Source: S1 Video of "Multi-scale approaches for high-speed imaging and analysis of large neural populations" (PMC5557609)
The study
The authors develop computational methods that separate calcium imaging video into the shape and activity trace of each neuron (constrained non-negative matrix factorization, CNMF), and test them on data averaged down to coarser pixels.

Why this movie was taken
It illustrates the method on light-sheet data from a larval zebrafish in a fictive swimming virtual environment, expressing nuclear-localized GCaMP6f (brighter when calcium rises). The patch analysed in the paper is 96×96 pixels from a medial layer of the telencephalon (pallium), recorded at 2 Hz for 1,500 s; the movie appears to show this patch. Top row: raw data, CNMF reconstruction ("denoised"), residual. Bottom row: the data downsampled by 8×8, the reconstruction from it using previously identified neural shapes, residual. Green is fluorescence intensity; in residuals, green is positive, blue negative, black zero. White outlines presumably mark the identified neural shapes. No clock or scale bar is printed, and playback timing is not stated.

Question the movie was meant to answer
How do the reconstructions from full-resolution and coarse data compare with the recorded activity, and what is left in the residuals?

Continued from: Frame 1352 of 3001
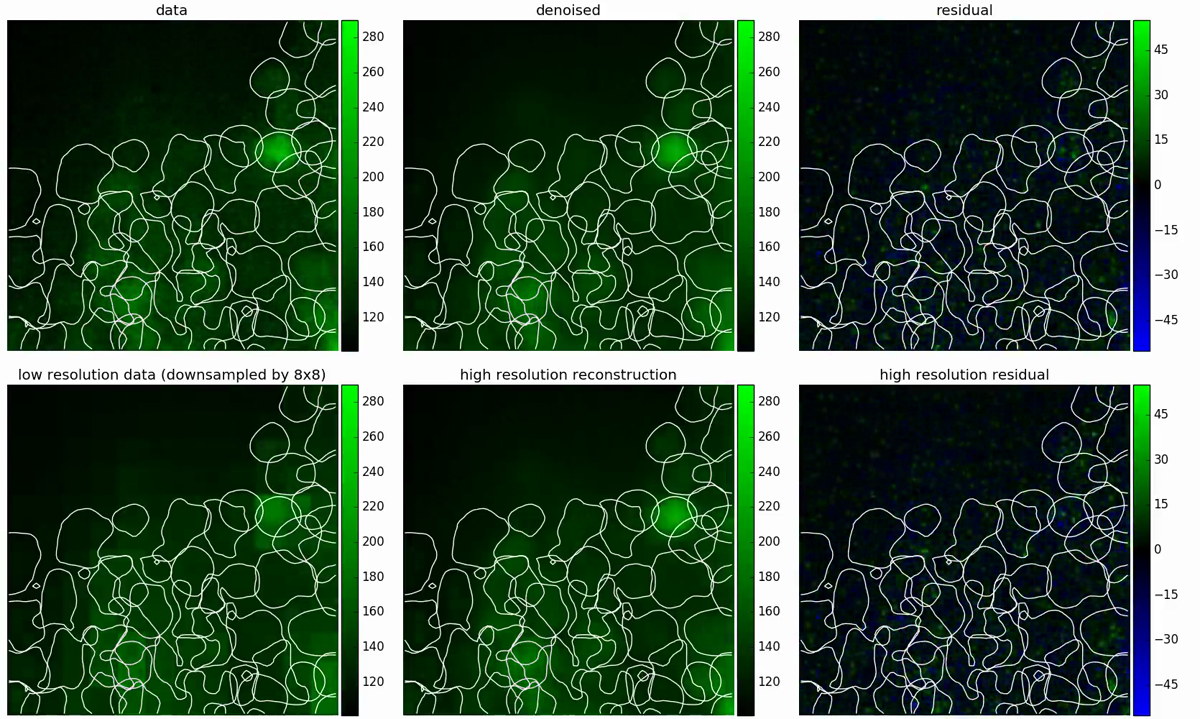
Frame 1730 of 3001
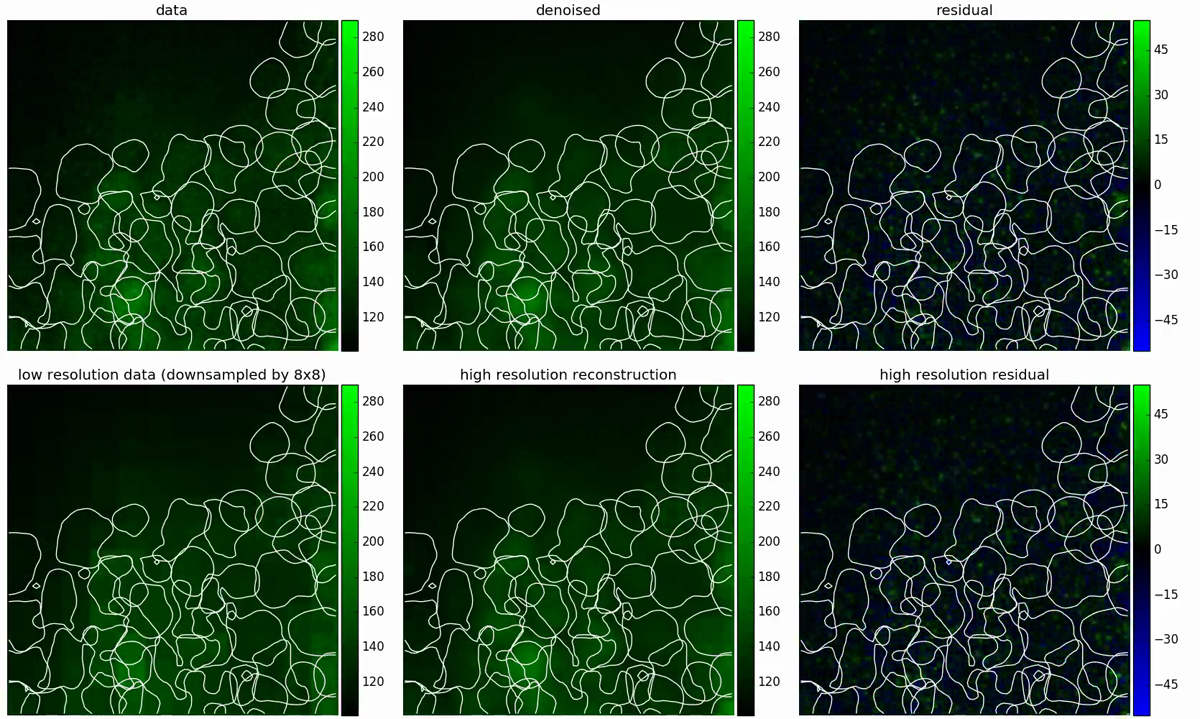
After a long lull, the overlapping edge neuron gives its strongest response yet. Its last bout clears within about 30 s (at 2 Hz) and it stays low until about 130 s. It then rises in steps, with a small bout near 135 s and a peak near 152 s, followed by smaller bouts to about 176 s, and is dim at the end. Calcium climbing over about 10 s before the peak suggests repeated or sustained firing rather than one burst. Other cells of the group and the outermost corner neuron brighten at the same peak, but less, so they may share the input at lower strength. The neuron between the central cluster and the tissue margin shows a weak rise just afterwards.

The outermost corner cell also has bouts near 50 and 75 s, when the overlapping neuron is quiet, so edge cells can fire apart. The cluster keeps its baseline glow, and the isolated neuron stays low apart from a faint rise near 145 s.

Both reconstructions follow the edge neuron's burst with only modest local residual, so the coarse data suffice for this response. At the end, a small positive residual marks fluorescence at the patch edge, probably a cropped cell the model underestimates. Weak positive residual over the unoutlined region may be diffuse background the model tracks poorly.

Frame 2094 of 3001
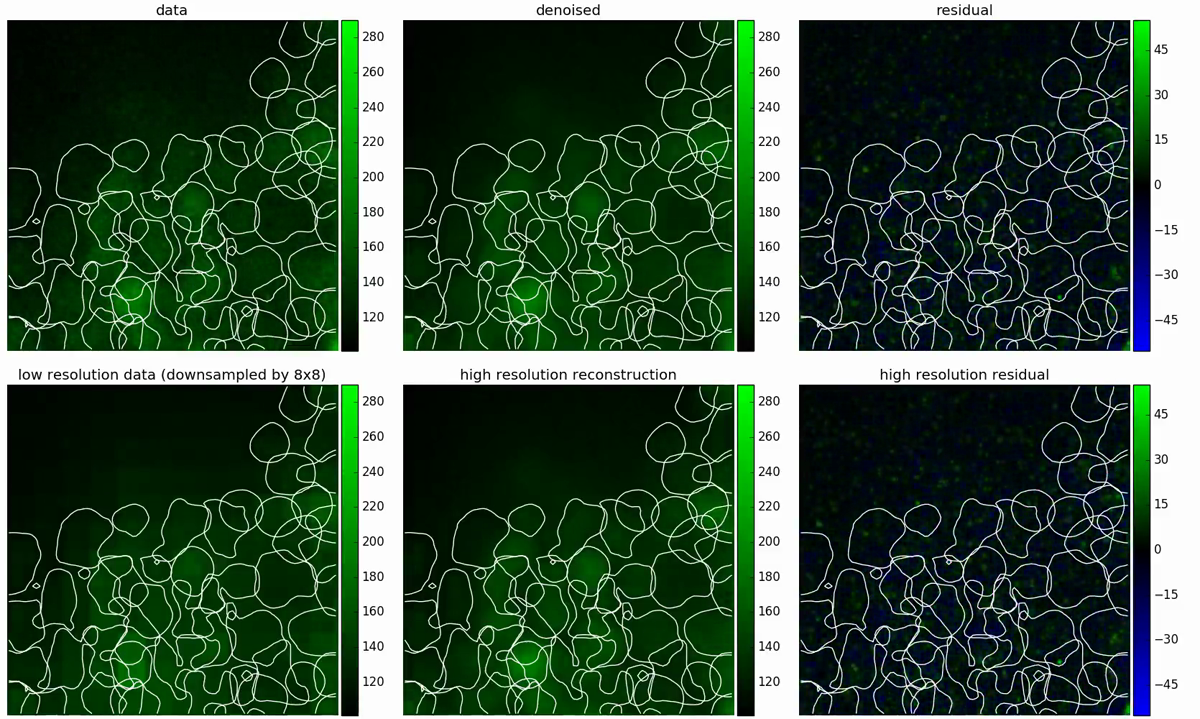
The pallial neurons stay in a low-activity state, broken by small bouts in different cells. The lower central neuron, whose glow is otherwise steady, fires a moderate burst about 50 s into this interval (at 2 Hz) and clears it over some 15 s. A cell of the overlapping edge group brightens near 57 s and again near 77 s, and has cleared most of that calcium by 90 s. The neuron between the central cluster and the tissue margin, dim before, has a short bout near 92 s while the edge is quiet. About 8 s before the end, several cells of the edge group brighten together; by the last sample they are fading, and the inner neuron is having another, slightly weaker bout. The two are not neighbours, and their separate timing gives little support for common input. The isolated neuron stays dark.

Both reconstructions place the inner neuron's response in one rounded nucleus with little residual. The coarse one makes the edge cells slightly too bright, leaving weak negative residual, probably because overlapping shapes are hard to divide. The earlier positive patch at the edge has gone, so it probably reflected transient activity; a small one now marks the extreme corner, perhaps a cropped cell.

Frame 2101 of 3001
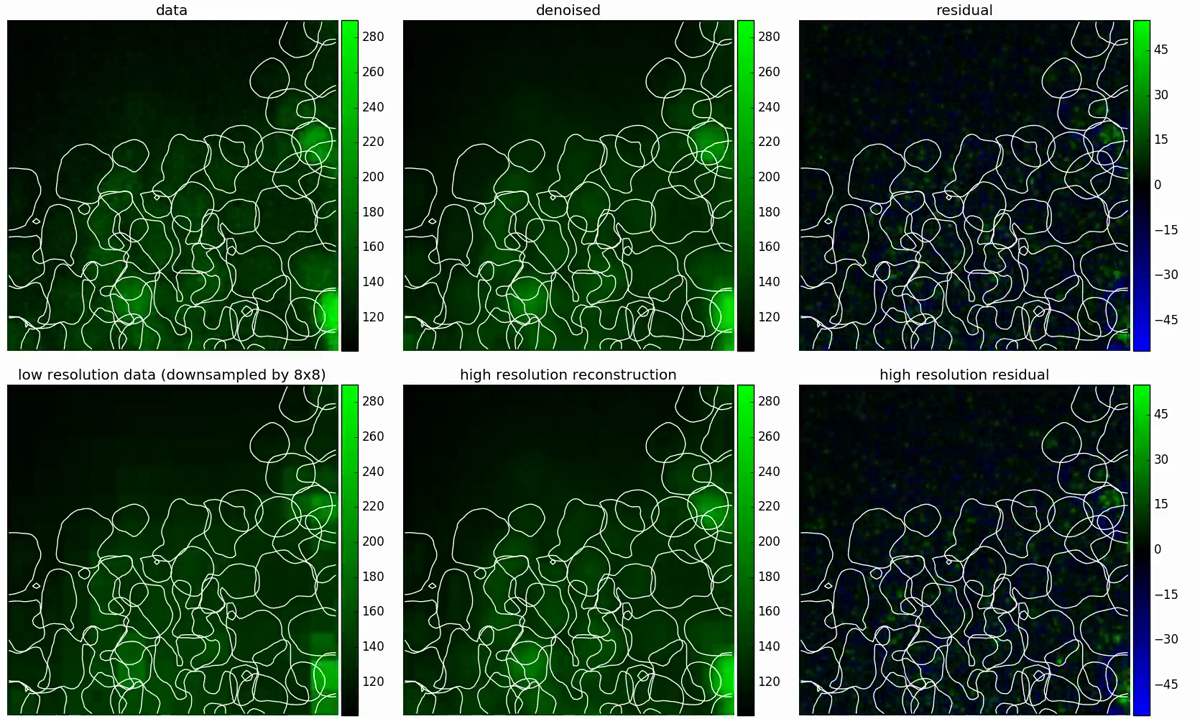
A strong corner response interrupts the low activity: the outermost corner neuron goes from dim to near the top of the display range within 3.5 s (at 2 Hz), most of that rise complete by 2.5 s, so a strong burst probably drove calcium in much faster than it cleared. A cell in the overlapping edge group brightens over the same seconds. These cells do not touch, so renewed shared input is more likely than scattered light. The inner corner neuron stays comparatively dim, so the drive is selective even between neighbours.

The neuron between the central cluster and tissue margin loses its glow as the edge cells rise, which again argues against an input common to both. The cluster and isolated neuron hold steady.

Both reconstructions recover the two responses, even from a few coarse blocks. Both residuals pair positive and negative patches in the edge overlap and show negative signal beside the corner cell, again pointing to imperfect shapes rather than coarse sampling alone.

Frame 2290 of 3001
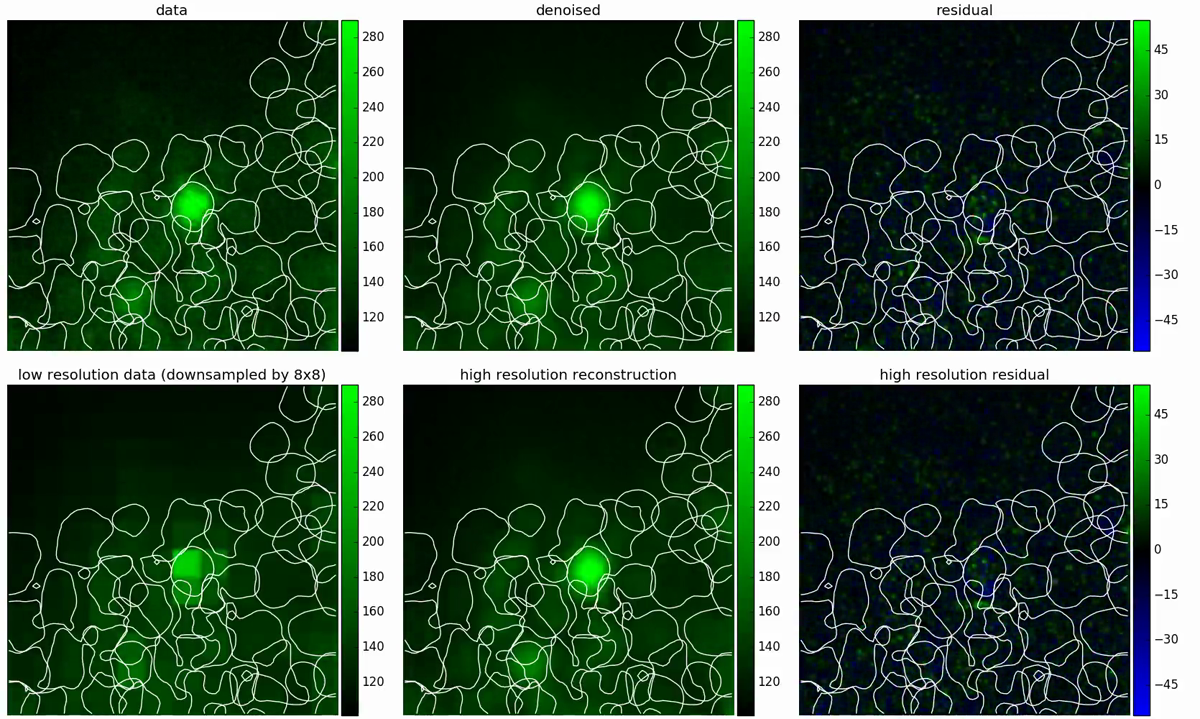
The corner and edge bursts end, and after smaller events a single inner neuron fires hard. Within 16 s (at 2 Hz) the outermost corner neuron and the active cell of the edge overlap have cleared their calcium, and neither strongly recovers in this interval. Near 60 s the larger outline nearer the corner brightens, but only a compact, round part of it, dim again within seconds. Both residuals are strongly positive there and negative around it, so one nucleus probably fired inside a fitted shape that is too large or merges two cells.

The rounded nucleus between the central cluster and the tissue margin has a small bout about 7.5 s before the end and returns near baseline. It then goes from dim to the top of the display range in about 1.5 s. Its touching neighbours barely change, so a strong burst driven by cell-specific input is likelier than a population event. The true peak is hidden by the display ceiling.

Both reconstructions confine this response to one nucleus, although coarse data spread it over a few blocks. Small positive residual at its border with the cell below suggests slightly imperfect shapes.

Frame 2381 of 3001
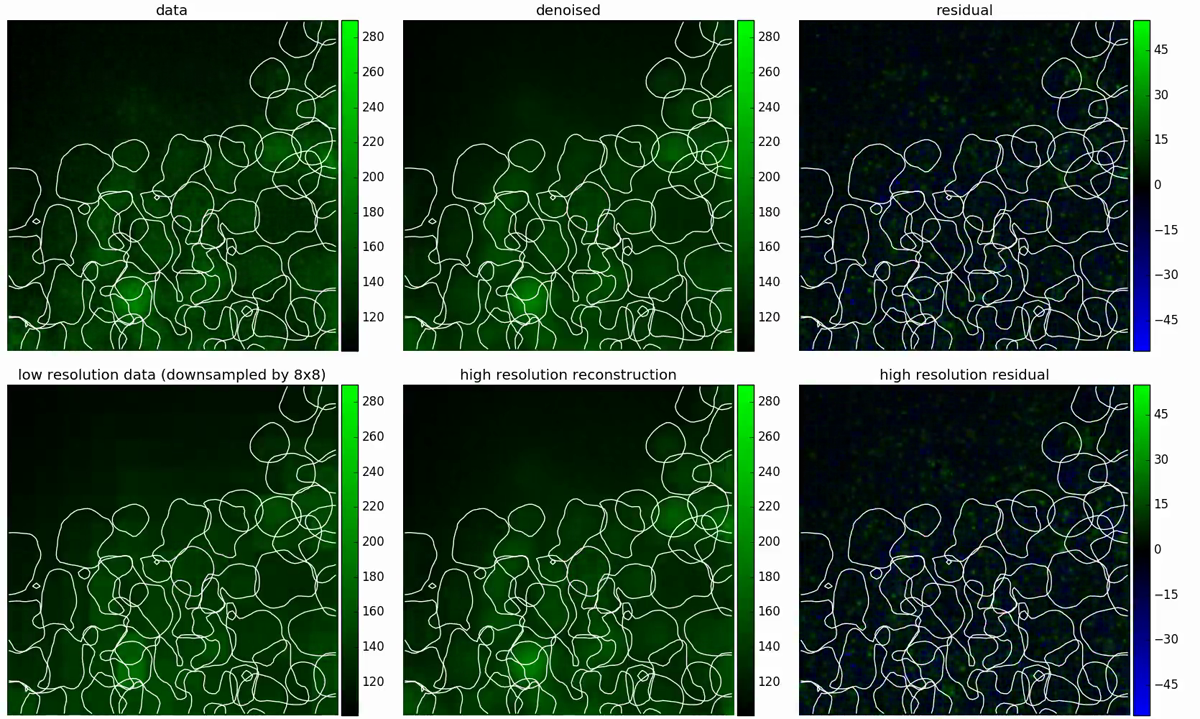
The inner neuron's burst proves brief, and the population goes quiet again. Within 7.5 s (at 2 Hz) its nucleus falls from the display ceiling to a faint glow, rises slightly once more near 10 s, and fades into the background over roughly the next 10 s. The small second rise suggests a few further spikes. Most of the calcium was thus cleared within seconds, much as in the central neuron earlier, so strong firing must have stopped soon after the peak. The cells touching it never follow, which again favours input specific to that cell.

By the end, the overlapping edge group brightens modestly, having been dim 7.5 s before, probably a weak new bout. The lower neuron of the central cluster stays level throughout, as expected of a resting baseline rather than bursts.

Both reconstructions follow these weak signals, and the border residual around the inner neuron disappears with its burst. That error therefore scaled with activity, as expected from slightly imperfect shapes.

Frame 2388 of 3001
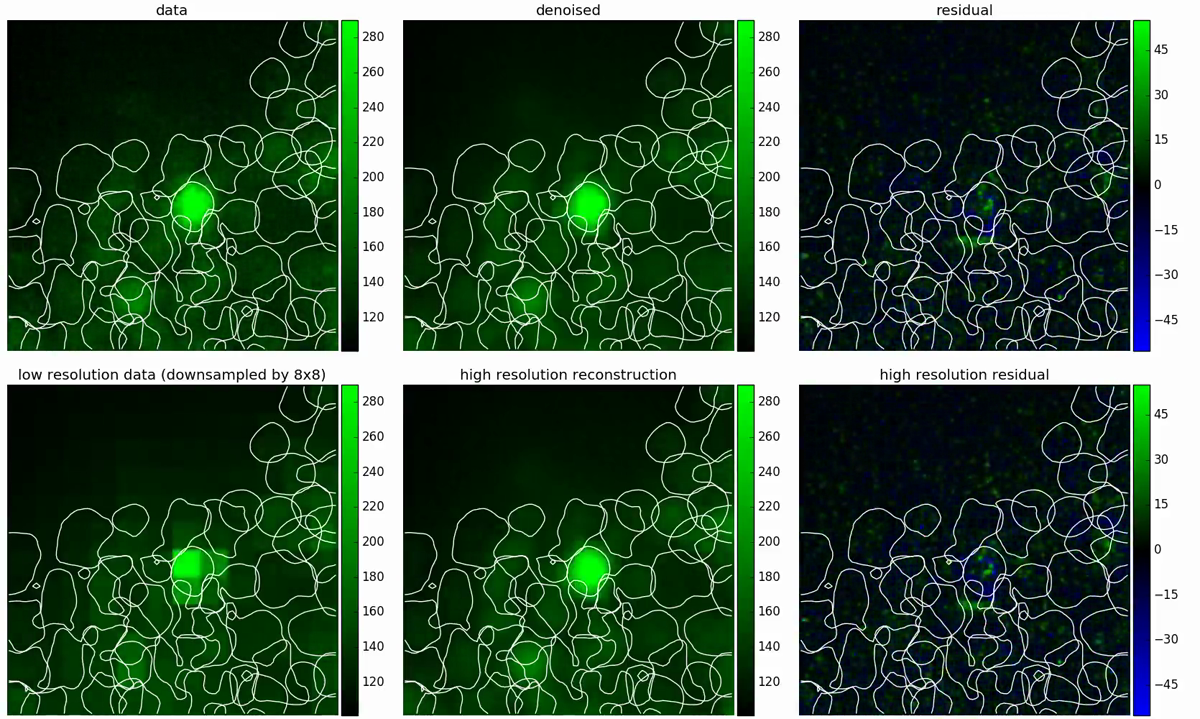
The inner neuron between the central cluster and the tissue margin, apparently the same cell that burst about 49 s ago (at 2 Hz), fires hard again. Its nucleus goes from background to the top of the display range within 2.5 s and is still there at 3.5 s, so calcium probably enters much faster than it is removed. This cell therefore combines a low baseline with brief, strong bouts. The touching neurons stay dim, again favouring cell-specific drive.

The edge group's modest glow shifts between members: the first cell to brighten is already weakening while two that overlap it or lie beside it are still rising. Overlapping shapes could blur that split, but different decay times suggest separate firing. The lower neuron of the central cluster holds its raised baseline.

Both reconstructions recover one rounded nucleus, although coarse data show only a few blocks. The positive residual returns at its border with the cell below, alongside mixed errors inside the nucleus. Its recurrence with the burst, at both resolutions, supports an imperfect fitted shape.

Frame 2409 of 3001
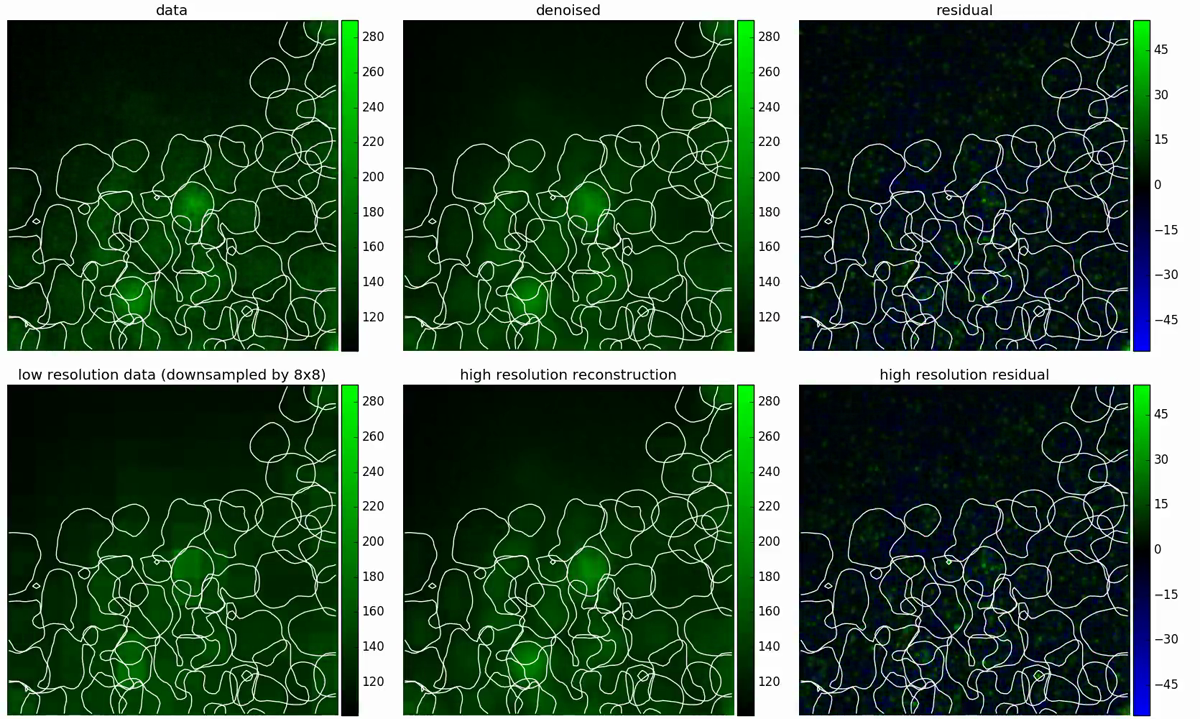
The inner neuron's second burst ends and its nucleus clears calcium, quickly at first and then more slowly. Within 3.5 s (at 2 Hz) it falls from the display ceiling to a moderate glow and dims further by 5.5 s, but roughly 30% of its visible rise remains near 10 s. A fast drop with a lingering tail fits calcium removal slowing as the concentration falls, although low-rate firing could also hold up the tail. The touching neurons again do not follow.

The lower neuron of the central cluster does not change, which fits a raised but stable baseline. The edge group's modest glow fades within about 7 s, at slightly different rates in its members, so its weak response ended without building.

Both reconstructions follow the decline. The border residual disappears with the burst, again as expected of an imperfect shape whose error scales with activity.

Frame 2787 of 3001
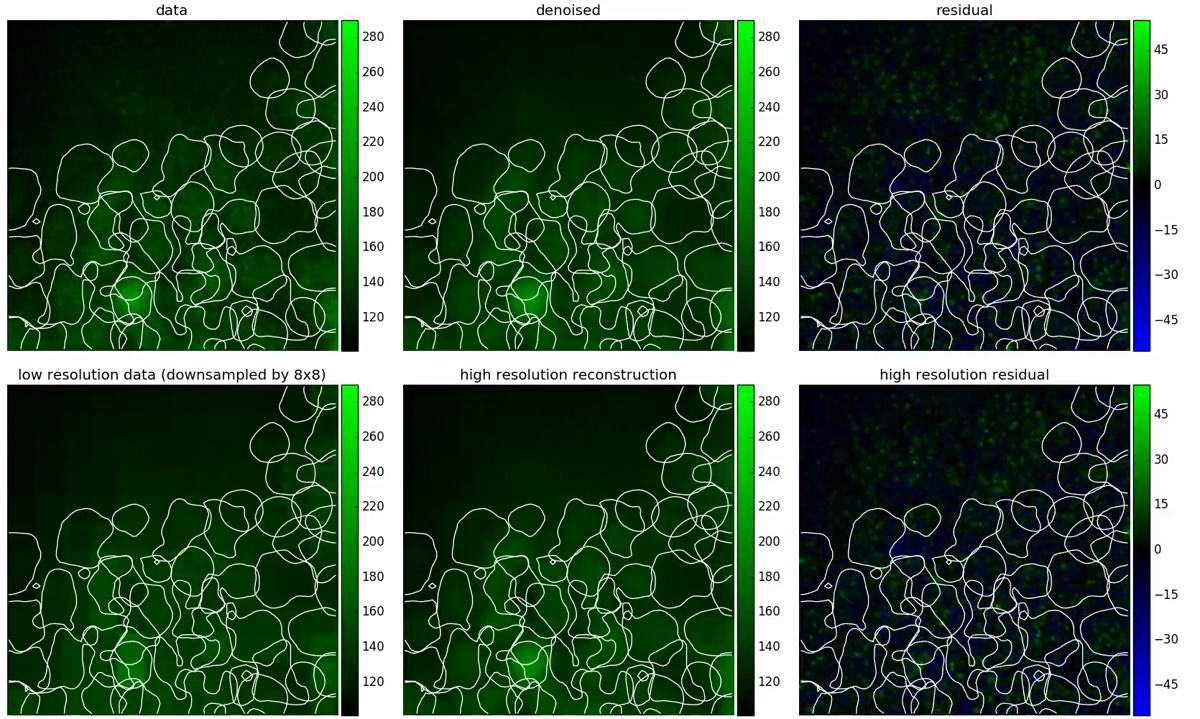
The inner neuron's tail ends, and after about two minutes at baseline it fires again. Its nucleus has faded into the background by 31.5 s (at 2 Hz), then brightens moderately near 160 s, peaks near 164 s, partly recovers near 173 s and is almost back to baseline at the end. This bout is much weaker than its bursts, so the cell can respond in a graded way. The large neuron of the central cluster brightens a few seconds after it, too late to be its scattered light.

The edge stays intermittently active. A cell of the overlapping group has short bouts near 32 and 110 s, another near 146 s, and a cell farther along the edge gives a clear burst near 173 s after building up over about 20 s. These scattered times suggest weakly coordinated inputs. The lower neuron of the central cluster keeps a raised glow.

Both reconstructions recover these responses. What they miss is diffuse: positive residual builds over the unoutlined region during the second half, with weak negative residual along the adjoining cells. Because both resolutions show it, the background model probably cannot follow a slow change there, such as out-of-focus fluorescence or slight tissue movement. A small positive spot in that region near 157 s is gone by the end, perhaps an unmodelled or out-of-plane cell.

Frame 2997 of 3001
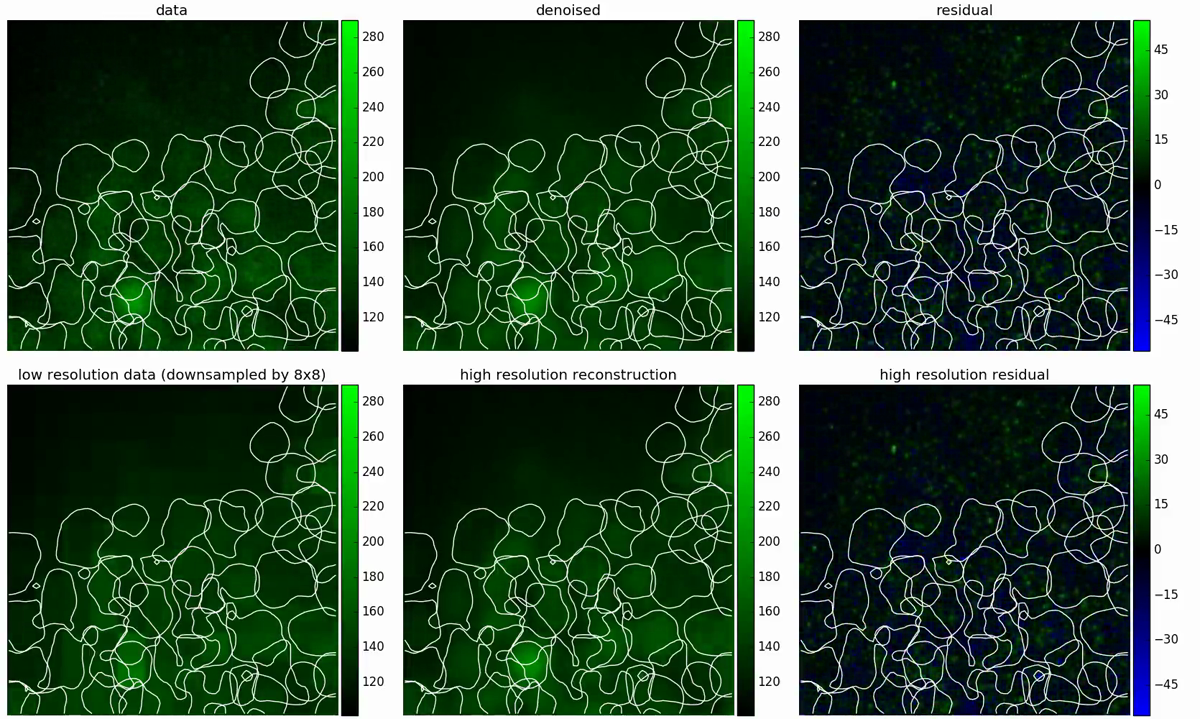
The pallial neurons end the recording mostly quiet, with small bouts at the patch edge. The larger outline nearer the corner brightens modestly about 35 s into this interval (at 2 Hz), is dim by 52 s, brightens again from about 89 to 95 s and is fading at the end. Its calcium was cleared between bouts, so the second rise needs renewed, weak firing. Cells in the overlapping edge group peak near 83 s and are falling by the time the larger one rises, and they do not respond with it at 35 s, so any shared input is at most intermittent. A cell farther along the edge brightens gradually over the last 30–40 s and stays raised, which suggests sustained low-rate firing. The lower neuron of the central cluster keeps its raised baseline.

Both reconstructions follow these responses but leave positive residual over the larger cell, as in its earlier bout, and a positive–negative pair in the edge overlap. Both errors fade with the activity and appear at both resolutions, again pointing to imperfect shapes. The diffuse residual over the unoutlined region persists, as expected of slow background fluorescence the model misses.

